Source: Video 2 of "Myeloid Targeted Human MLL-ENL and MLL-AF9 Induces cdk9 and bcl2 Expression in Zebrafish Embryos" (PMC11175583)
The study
The authors express human leukaemia fusion genes, MLL-ENL or MLL-AF9, under the zebrafish lysozyme C (lyz) promoter, which targets the myeloid lineage, and examine myeloid development and drug responses in zebrafish embryos. Embryos are transient transgenics, injected at the one-cell stage with the construct and transposase mRNA.

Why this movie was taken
It is part of a check of heart and blood vessel function in injected embryos. It shows a live, briefly anaesthetised and immobilised lyz:MLL-ENL injected embryo; the text gives the age as 48 hours post fertilisation. S1 Video is the wild-type counterpart. The image is a single greyscale panel that appears to be transmitted light (the methods list differential interference contrast or epifluorescence on a stereo microscope), with no fluorescent marker visible. After filming, embryos were fixed and analysed for MLL expression. The body region, frame interval and scale are not stated, and no clock or scale bar is printed. There are 100 frames of 640 by 480 pixels.

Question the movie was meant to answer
What is the state of red blood cell circulation in an embryo injected with lyz:MLL-ENL?

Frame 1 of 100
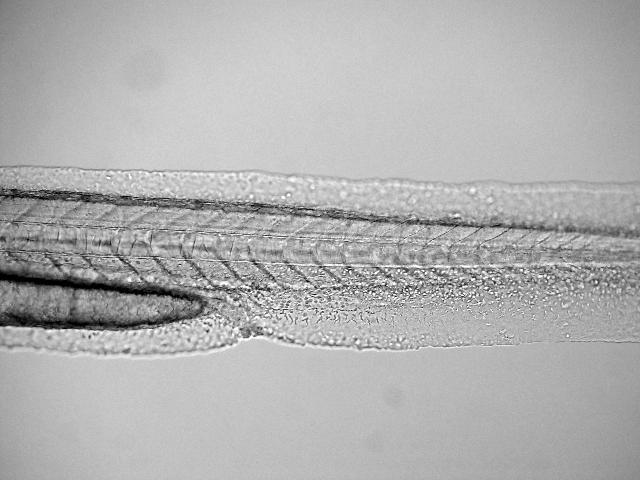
This is the trunk and anterior tail of a living zebrafish embryo, where blood pumped by the heart normally runs tailward in the dorsal aorta beneath the notochord and returns through the caudal and posterior cardinal veins. At about 48 hours, most circulating cells in wild-type embryos are primitive erythrocytes, made in the intermediate cell mass without needing the lyz promoter. MLL-ENL is aimed at myeloid cells, so the movie asks whether the heart, vessels and red cell supply still work in an embryo carrying it, probably as a mosaic.

The axis looks well patterned: vacuolated cells fill a straight notochord, oblique boundaries separate the muscle segments, and the yolk extension tapers to its end just ahead of the vent, with thin fin folds above and below. Behind the vent, the ventral tail is densely granular beneath the muscle. This is where the caudal vein plexus lies and where blood stem cells are known to lodge as the caudal haematopoietic tissue, but unlabelled contrast cannot tell blood cells there from stroma or skin.

I see no obvious swelling or large pool of blood. One still cannot show flow; the test is whether cells move along the aorta and vein in later frames.

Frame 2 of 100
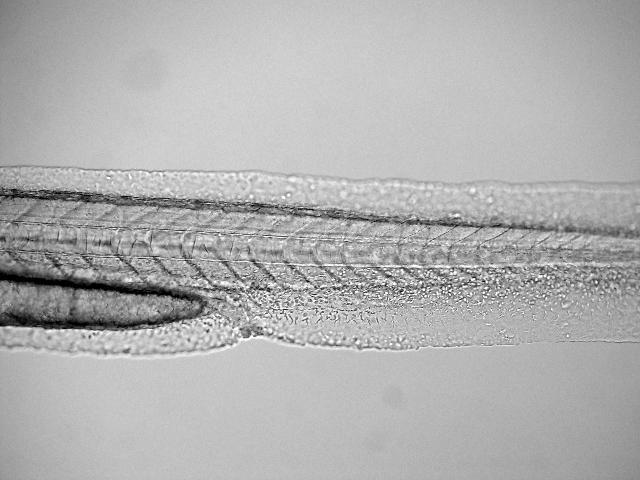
Blood is already moving through this embryo. From frame 1 to frame 2 the grain is replaced along two continuous strips, one directly beneath the notochord and one deeper, while the notochord, muscle segments and fin folds hold still. The strips follow the dorsal aorta and the posterior cardinal and caudal veins. They join near the end of the tail in view, where the artery turns back into the venous plexus, as expected if erythrocytes fill the whole circuit.

One cell can be followed by itself. It crosses the notochord in an intersegmental vessel and climbs dorsally between the two frames, which makes that vessel probably an intersegmental artery fed by the aorta. In the cardinal vein the best match between frames is a headward shift of about a third of a muscle segment.

The cells in the aorta change too much to be matched with confidence, so their speed is not readable here. The anaesthetic has silenced the skeletal muscle, so these displacements belong to blood rather than to a twitch.

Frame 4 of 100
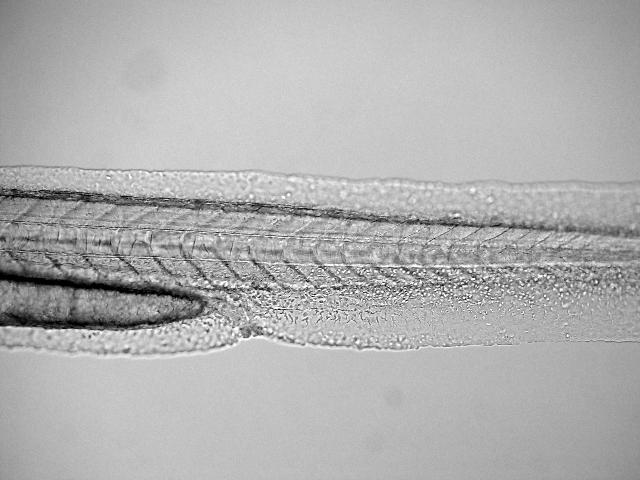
Red cells keep flowing through the aorta and veins, and some also perfuse the intersegmental vessels. The cell that was climbing at frame 2 moves on toward the back at frame 3. In a neighbouring intersegmental vessel, nearer the head, another cell comes down across the spinal cord and reaches the notochord by frame 4. One vessel carrying blood up and another carrying it down is what paired arterial and venous intersegmental vessels would do; in zebrafish these vessels become a mixed set of arteries and veins (PMC6737902).

In the cardinal vein the cells shift headward by about a third of a muscle segment per frame. In the aorta the best match is a larger tailward shift of up to half a segment, although the match is weak because fast cells rearrange between frames.

The trunk muscles stay still, so the movement comes from the circulation. Whether it is as strong as in wild type cannot be judged from three frames.

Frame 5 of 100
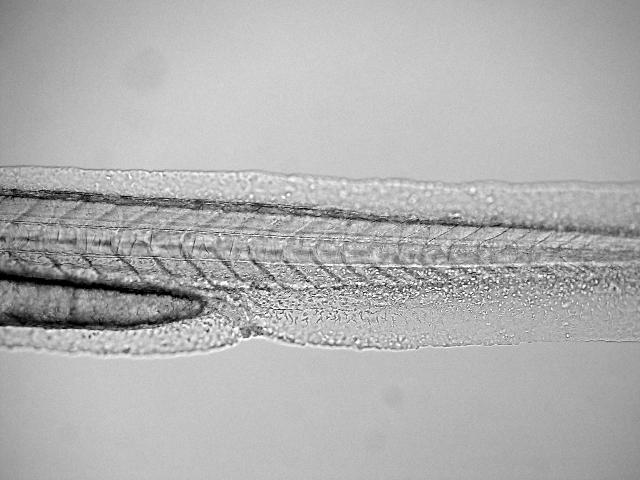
Blood flow continues. The descending cell drops further across the notochord toward the vessels below, and a second cell appears behind it in the same intersegmental vessel, so this is probably an intersegmental vein draining cells in single file. Along the aorta and vein the grain is again replaced, far more than in the tissue around them.

The aortic cells now match best with a tailward step of only about a fifth of a segment, smaller than in the preceding frames. This is what the slow part of a heartbeat would look like, when the ventricle refills and pressure in the aorta falls, but one weak match is not proof of rhythm. The venous cells still step headward by about a third of a segment.

Behind the vent, most of the coarse grains and the branched marks of the ventral fin fold keep their places. They are probably skin, stroma and fin mesenchyme lying over the vessels, and they partly hide the cells passing beneath.

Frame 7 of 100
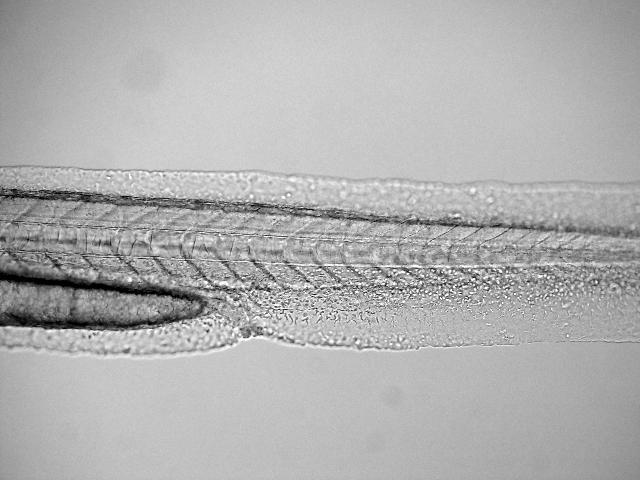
The two cells in the intersegmental vein keep descending in single file across these frames. The leading one has crossed the notochord by frame 7, with the second a short distance behind. Each moves up to about a quarter of a muscle segment per frame, which is passive transport by blood rather than crawling. Cells inside the aorta and cardinal vein are again replaced between frames.

This rules out arrest, because stalled blood would leave the same cells in place. It also rules out a vessel nearly empty of cells: in the trunk, closely spaced cells fill both main vessels. No stationary column or pool of blood is visible.

Primitive erythrocytes are the likely identity, because they make up most of the circulating cells at this age. The image has no marker, so an occasional myeloid cell among them would not be recognised. The frames cannot yet show whether MLL-ENL changes how fast the blood moves.

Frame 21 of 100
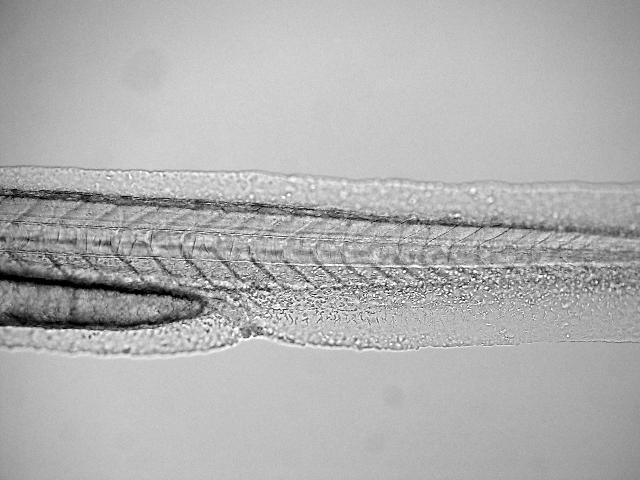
The heart is driving a pulsed flow. Aortic cells move tailward, slow to about a fifth of a muscle segment per frame near frames 10 and 17, and between these points move too fast to be matched reliably. The even spacing of the slow points, about six or seven frames, fits ventricular filling between ejections, and the trunk itself rocks minutely with a similar spacing. In the cardinal vein the cells run headward at roughly a quarter to half a segment per frame, so the pulse is weaker there.

Single cells show the smaller branches are open too. One enters an intersegmental artery near frame 8 and climbs, slowing around frames 10 to 12 as the aorta slows. Others descend a neighbouring vessel near the yolk extension tip and return toward the vein.

No pool of cells builds up and no swelling develops, so outflow and return appear balanced. Flow in other embryos of this age is also a rhythm of fast and slow movement (PMC2664803).

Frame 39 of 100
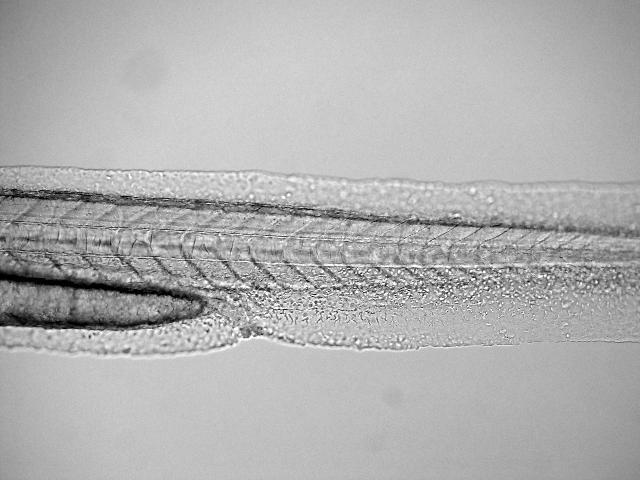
The heart keeps a regular rhythm. Aortic cells reach their slowest tailward movement near frames 23, 29 and 36, again about six frames apart, and speed up after each one. The cardinal vein keeps moving headward at about a third of a segment per frame and never comes to rest. The artery takes most of the pulse, while the capillary-like branches and the vein probably smooth it.

An erythrocyte enters another intersegmental artery above the yolk extension around frame 28 and climbs in shortening steps until frame 31, as the aortic pulse passes through its slow phase. Near the yolk extension tip, another cell descends at frames 35 and 36. Perfusion therefore reaches the segmental branches as well as the main trunk vessels.

There is no growing pool of cells and no swelling. The healthy look of the trunk is weaker evidence than the moving cells, because zebrafish embryos can survive several days without circulation (PMC7554775).

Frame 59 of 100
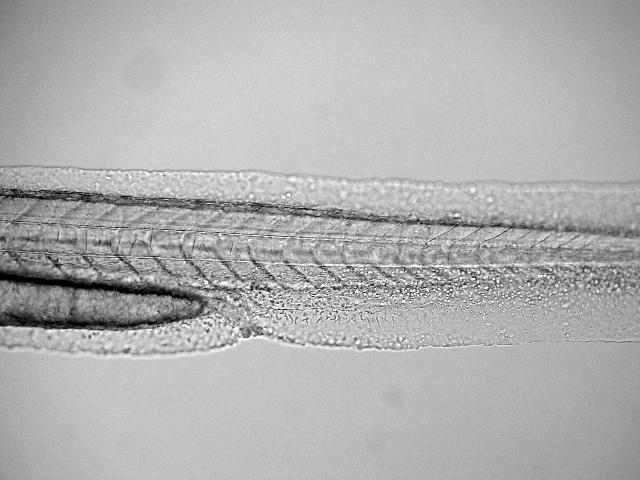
Pulsed flow continues, and one small vessel shows a pause of its own. A cell descending an intersegmental vessel near the yolk extension tip reaches the lower edge of the notochord at about frame 42 and stays there until about frame 53, almost two heartbeats, before moving on toward the deeper vessels at frames 54 and 55. During that pause cells keep streaming in the aorta and cardinal vein, so this is a local hold-up rather than a stop in the circulation. A narrow lumen or a brief contact with the vessel wall could cause it. Lyz-expressing macrophages are known to pause in flowing blood (PMC1877083), but this unlabelled cell cannot be assigned to that type.

The aorta reaches its slow phase near frames 42, 48 and 55, which keeps the same rhythm. Cells also change throughout the caudal vein plexus behind the vent, where blood returns through several looping channels.

The tail shows no pool of cells, bleeding or swelling. Sustained flow is expected if MLL-ENL spares the erythrocytes, heart and vessels, but the frames do not show where it is expressed.

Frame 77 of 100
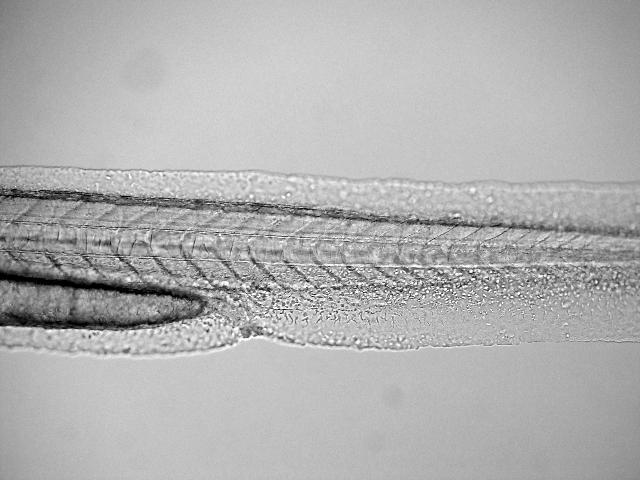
The circulation stays steady. Aortic cells reach slow points near frames 61, 67 and 74, so the heart still beats about once every six frames. Around frames 59 to 61 their tailward step shortens from nearly half a muscle segment to about a fifth, which shows one pulse dying away. The venous cells continue headward.

A cell enters an intersegmental artery at about frame 58 and climbs in shrinking steps over the same frames, nearly stopping by frame 62. Its slowing matches the aorta that feeds it, so the pressure pulse reaches these fine branches. Behind the vent, cells are still replaced along the caudal artery and through the channels of the vein plexus, while the grains in the overlying skin and stroma keep their places.

The ventral tail shows no pool of cells, bleeding or swelling, so return keeps up with supply. Any MLL-ENL effect on the number of myeloid cells would probably need hours to days and would not show in a recording of a few heartbeats.

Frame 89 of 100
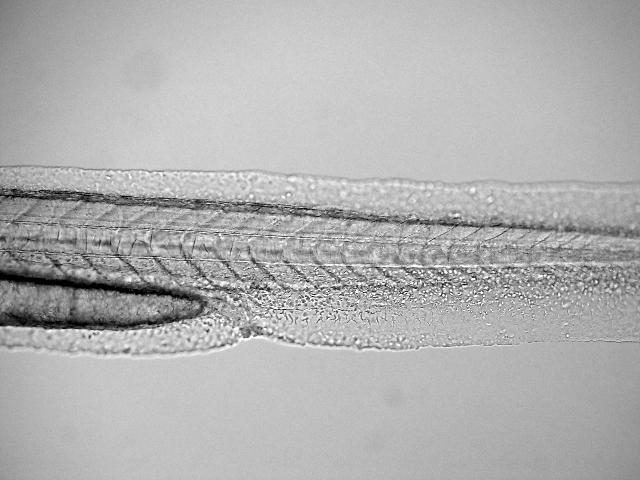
Cells continue to circulate with the same rhythm. The aorta slows near frames 80 and 86, and at the second of these its cells advance only about a tenth of a muscle segment in a frame, still tailward and without visible backflow. The heart therefore seems to be ejecting blood at regular intervals, with forward movement just persisting between beats.

Cells descend the intersegmental vessel near the yolk extension tip at frames 78 and 79 and again at 83 and 84, while others climb a vessel closer to the head at frames 79 to 82. The small rounded grains behind the vent and the branching marks of the ventral fin fold keep their places, so they are probably skin and fin mesenchyme.

Flow strength must be read with the anaesthetic in mind. In zebrafish embryos, ordinary anaesthetic doses of tricaine (MS-222) lowered heart wall velocities by about 30% before the heart rate fell significantly (PMC2291041). A weak pulse would not by itself point to MLL-ENL.

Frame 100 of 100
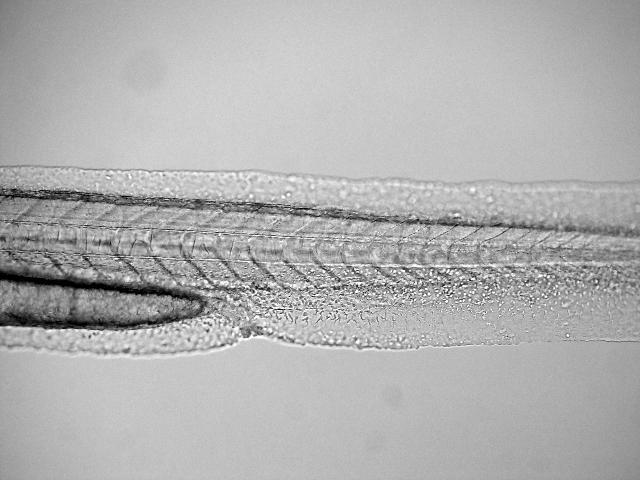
The embryo ends the recording with its circulation running. Aortic cells slow near frames 92 and 98, again about six frames apart, and their movement remains tailward, while cells in the cardinal vein run headward at about a third of a muscle segment per frame. One erythrocyte enters an intersegmental artery near frame 90, almost stops at frames 92 and 93, then jumps dorsally by frame 95. Its hesitation coincides with the slow phase of the aorta, so a heartbeat is carried into this branch.

No pool of cells, bleeding or swelling has appeared. The aorta, its turn into the venous plexus near the end of the tail in view, the cardinal vein and the intersegmental vessels still carry cells.

The MLL-ENL-injected embryo therefore has sustained, pulsatile red cell circulation, probably because its primitive erythrocytes, heart and vessels form largely independently of lyz-driven cells. Absolute speed is unknown without a frame interval and scale, and with mosaic expression the result bears on MLL-ENL only if this embryo proves MLL-positive.

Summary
The heart pumps blood in pulses around a closed circuit in this MLL-ENL-injected embryo. Cells run tailward in the aorta beneath the notochord, turn near the end of the tail in view, pass through looping channels of the caudal vein plexus and return headward in the posterior cardinal vein. At 48 hours most of these cells are probably primitive erythrocytes, which form from the intermediate cell mass separately from the early lyz-expressing myeloid cells (PMC1877083). Single cells also climb some intersegmental vessels and descend others, so the segmental branches are perfused.

The pulse repeats about every 6.3 frames, roughly 15 beats from frame 4 to frame 98. In the slow part of each beat aortic cells advance about a tenth to a fifth of a muscle segment per frame; in the fast part they outrun matching between frames. Venous cells move at about a quarter to half a segment per frame with a weaker pulse. The trunk shifts minutely with the same rhythm. The main vessels show no lasting halt, and no pooling, bleeding or swelling develops.

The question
Red cell circulation is present, pulsatile and sustained from frame 1 to frame 100, through artery, vein plexus and intersegmental vessels, so the movie answers the question for this embryo. It also resembles the wild-type embryo of S1 Video, which shows the same circuit and about 6.5 frames per beat. The slow aortic phase there is also about an eighth to a seventh of a segment per frame, and the venous step about a third. This comparison assumes that both were filmed at the same frame rate, and it is one embryo of each kind. Absolute speed, heart rate and red cell number cannot be read, because interval and scale are unstated. If this heart beat at about 125 per minute, as measured in other embryos at 52 hours (PMC2664803), the frames would be near 13 per second. Moving cells carry no red cell marker, and linking the result to MLL-ENL requires this embryo's MLL result.

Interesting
1. The aorta pulses strongly while the vein flows more evenly, and the vein seems slowest about one frame after the aorta. The vessel bed between them probably damps the pulse. I am confident of the difference and less sure of the delay. High-speed imaging of gata1:DsRed erythrocytes along each vessel, beside wild type, would measure both.

2. A cell pauses in an intersegmental vessel from about frame 42 to frame 53 while the main vessels keep flowing. A narrow lumen, low pressure or wall contact could hold it, and a myeloid cell is possible. I am confident of the pause and unsure of the cell. A combined lyz, gata1 and endothelial reporter would identify it, and counting pauses would show whether they are commoner with MLL-ENL.

3. Many grains in the ventral tail stay fixed while the vessel cells stream beneath or beside them. They are probably skin or stroma, but some could be lodged blood progenitors or myeloid cells. I am fairly sure most are resident and unsure of their identity. A lyz reporter with skin and endothelial markers, followed by counts against wild type, would show whether MLL-ENL alters this population.

